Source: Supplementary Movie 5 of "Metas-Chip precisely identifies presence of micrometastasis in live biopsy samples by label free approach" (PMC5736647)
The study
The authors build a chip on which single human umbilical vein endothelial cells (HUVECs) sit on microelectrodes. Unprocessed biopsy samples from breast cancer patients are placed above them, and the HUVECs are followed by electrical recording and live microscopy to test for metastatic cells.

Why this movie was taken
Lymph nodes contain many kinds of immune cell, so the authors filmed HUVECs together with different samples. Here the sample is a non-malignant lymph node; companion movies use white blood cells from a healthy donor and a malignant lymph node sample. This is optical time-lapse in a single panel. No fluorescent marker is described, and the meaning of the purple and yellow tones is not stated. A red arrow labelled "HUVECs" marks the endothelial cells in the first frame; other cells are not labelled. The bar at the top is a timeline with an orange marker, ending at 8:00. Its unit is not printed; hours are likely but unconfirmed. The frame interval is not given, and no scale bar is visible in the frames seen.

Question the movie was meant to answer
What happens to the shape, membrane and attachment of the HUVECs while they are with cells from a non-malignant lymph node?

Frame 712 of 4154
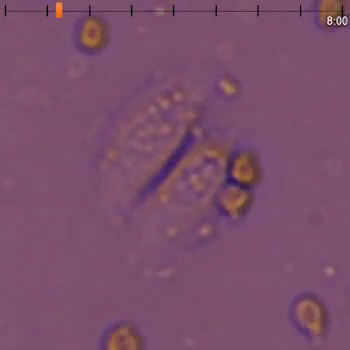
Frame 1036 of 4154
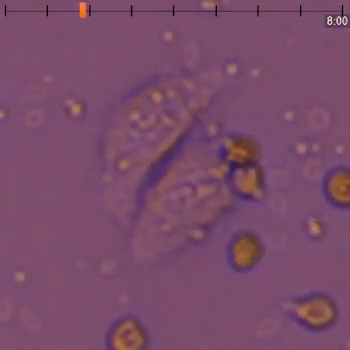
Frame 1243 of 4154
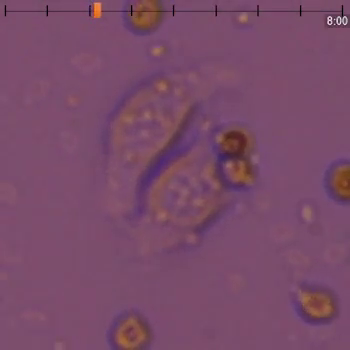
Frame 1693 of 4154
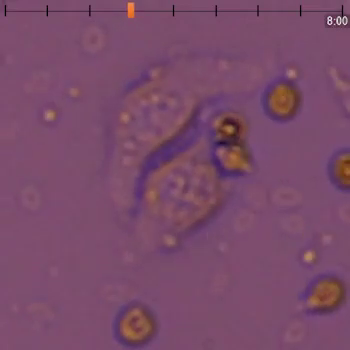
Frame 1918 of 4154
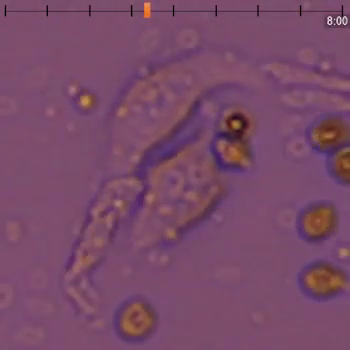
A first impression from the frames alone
The docked pair gradually moves from an outer edge into the cleft between the HUVECs, with the dark-ringed cell leading. Seen: at frames 593-830 both cells sit on the lower HUVEC's outer edge. The pair turns inward by 2449-2608. By 4024-4150 the dark-ringed cell lies in the cleft between the HUVECs, at the open end of the dark band, while the textured cell trails outside. At 4105 the dark-ringed cell's outline blends into the band. By eye, the whole field also drifts: the stationary round cell below the pair shifts the same general way as the lower HUVEC. The pair's sideways move toward the contact does not follow that drift. Known: leukocytes often crawl to endothelial junctions before crossing between cells. Inference: this may be very slow homing to a junction. Alternatively, the closing HUVEC bodies may squeeze or carry the pair inward. The notes record small shifts but not this overall change of place.

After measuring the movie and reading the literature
A cell pair swings towards an endothelial gap
In one movie, one pair of lymph-node cells stuck beside a blood-vessel cell pivoted together over about six hours, leaving the round dark one at the mouth of the gap between two vessel cells, with no sign seen that it crawled there or entered.

This rests on one pair of cells in one movie, with no z-stack or label, so whether a cell entered a junction cannot be tested. Movies 6-9 gave no matching pair (0 of 4, by eye).

Two lymph-node cells dock on the outer side of the lower of two neighbouring HUVECs. The first reader saw them move gradually into the cleft, the dark-ringed one leading, perhaps homing slowly to a junction.

The change of place is real. With a substrate cell as reference, the dark cell's bearing about the lower HUVEC goes from 13 degrees (frame 645) to about 50 (1250-2300) and 81 (4140); its distance to the upper HUVEC's centre falls from 112 to 49 px. A smaller tracking box reduces the later bearing change from 33 to about 25 degrees. The lower HUVEC's axis holds its direction.

The description needs correcting. Motion is stepwise. The textured cell does not enter the cleft. Spacing within the pair stays at 24-29 px after docking while the pair turns from 90 to 155 degrees, and the textured cell's tip turns with it. The trend correlation of 0.96 overstates this: turn-by-turn correlation is 0.53-0.56, not significant at the longest interval (n=10), with no lag. So the dark cell is not shown to lead, nor the textured cell to drive. At the end the dark cell lies at the open mouth, about 14 um to the side of the line joining HUVEC centres; its blending with the dark band coincides with a refocus.

The pair also moves with the lower HUVEC rather than the upper. Correlations are 0.46-0.87 using its body, but only 0.13-0.44 using its far tip, so coupling may be to the local margin. The dark cell moves further than that HUVEC, so carriage alone is insufficient.

Ring and tail do not require HUVEC contact: one of three long-resident cells off the HUVECs became a dark ring, and the one tailed cell there reversed its tail. Net speed relative to the HUVEC is about 0.06 um/min; NK cells on endothelium show a median near 5.

I favour, at about 60%, an adherent doublet partly carried by a HUVEC and pivoting; active homing is about 12%. Force, viability and height are untested.

The paper prints this event in Fig 6h and again in its review file, but uses it only to report no retraction or blebbing. Leukocytes reaching endothelial contacts by crawling are well known (PMC8437435). What remains new is one measured pivot.

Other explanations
1) Slow active homing of D to the junction, about 12%. For: ends nearer the contact; moves more than the HUVEC; enters no reversal after 3700. Against: stepwise, round, spacing to X fixed, about 0.06 um/min net relative to the HUVEC versus a 5.02 um/min median path speed for NK cells on endothelium (PMC4344232; net versus path, different cells, so rough). Missing decisive test: z-stack with junction label.
2) Textured cell actively turns or crawls and swings its partner, about 20%. For: tip and pair turn together. Against: zero lag gives no cause; it overlaps with the best reading.
3) HUVEC edge draws in or engulfs a dying cell, about 4%. No engulfment seen; no viability label.
4) Drift, splice or refocus produces the whole effect, about 2%. Relative positions still change after correction; focus jumps (2661-2682, 4096-4103) do not shift the cells.
5) Remainder about 2%. D may simply lie above the cleft in projection under any reading.

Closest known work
Nearest: PMC8437435 (opened by passages). Neutrophils on TNF-treated HUVECs under flow crawl to and along junctions and exit at junctional protrusions. Same: a leukocyte reaching a HUVEC-HUVEC contact. Differs: inflamed monolayer, flow, active crawling and diapedesis seen; here hours, two sparse HUVECs, round cell in a doublet, no diapedesis seen.
PMC4344232 (opened by passages): NK cells migrating over endothelium before crossing; used for speed.
PMC5736647 (source, opened by passages): same event visible in stills only.
PMC5321563 and PMC2248224: search results only, not opened.
What is left as new: only the measured pivot of one docked doublet. Searches for carried or dragged cells found no match, which is a limited search.

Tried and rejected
Pure stage drift. Rotation of the HUVEC body (axis 47-52 deg). Junction entry at 4105 (refocus; D 35 px to the side of the centre line). Dark ring as junction-specific (1 of 3 off-HUVEC cells also does it). 'Textured cell turns first' (zero lag). My earlier r=0.96 as evidence of rigid rotation (trend; replaced by increments of 0.53-0.56). My earlier claim that several tailed or darkening cells were seen off the HUVECs: on recounting, one tailed cell turning and one cell darkening; the dark cell below was already brown on arrival and is not counted. First angle plot in a check was blank; printed values used. Tip search limited to X's right half.

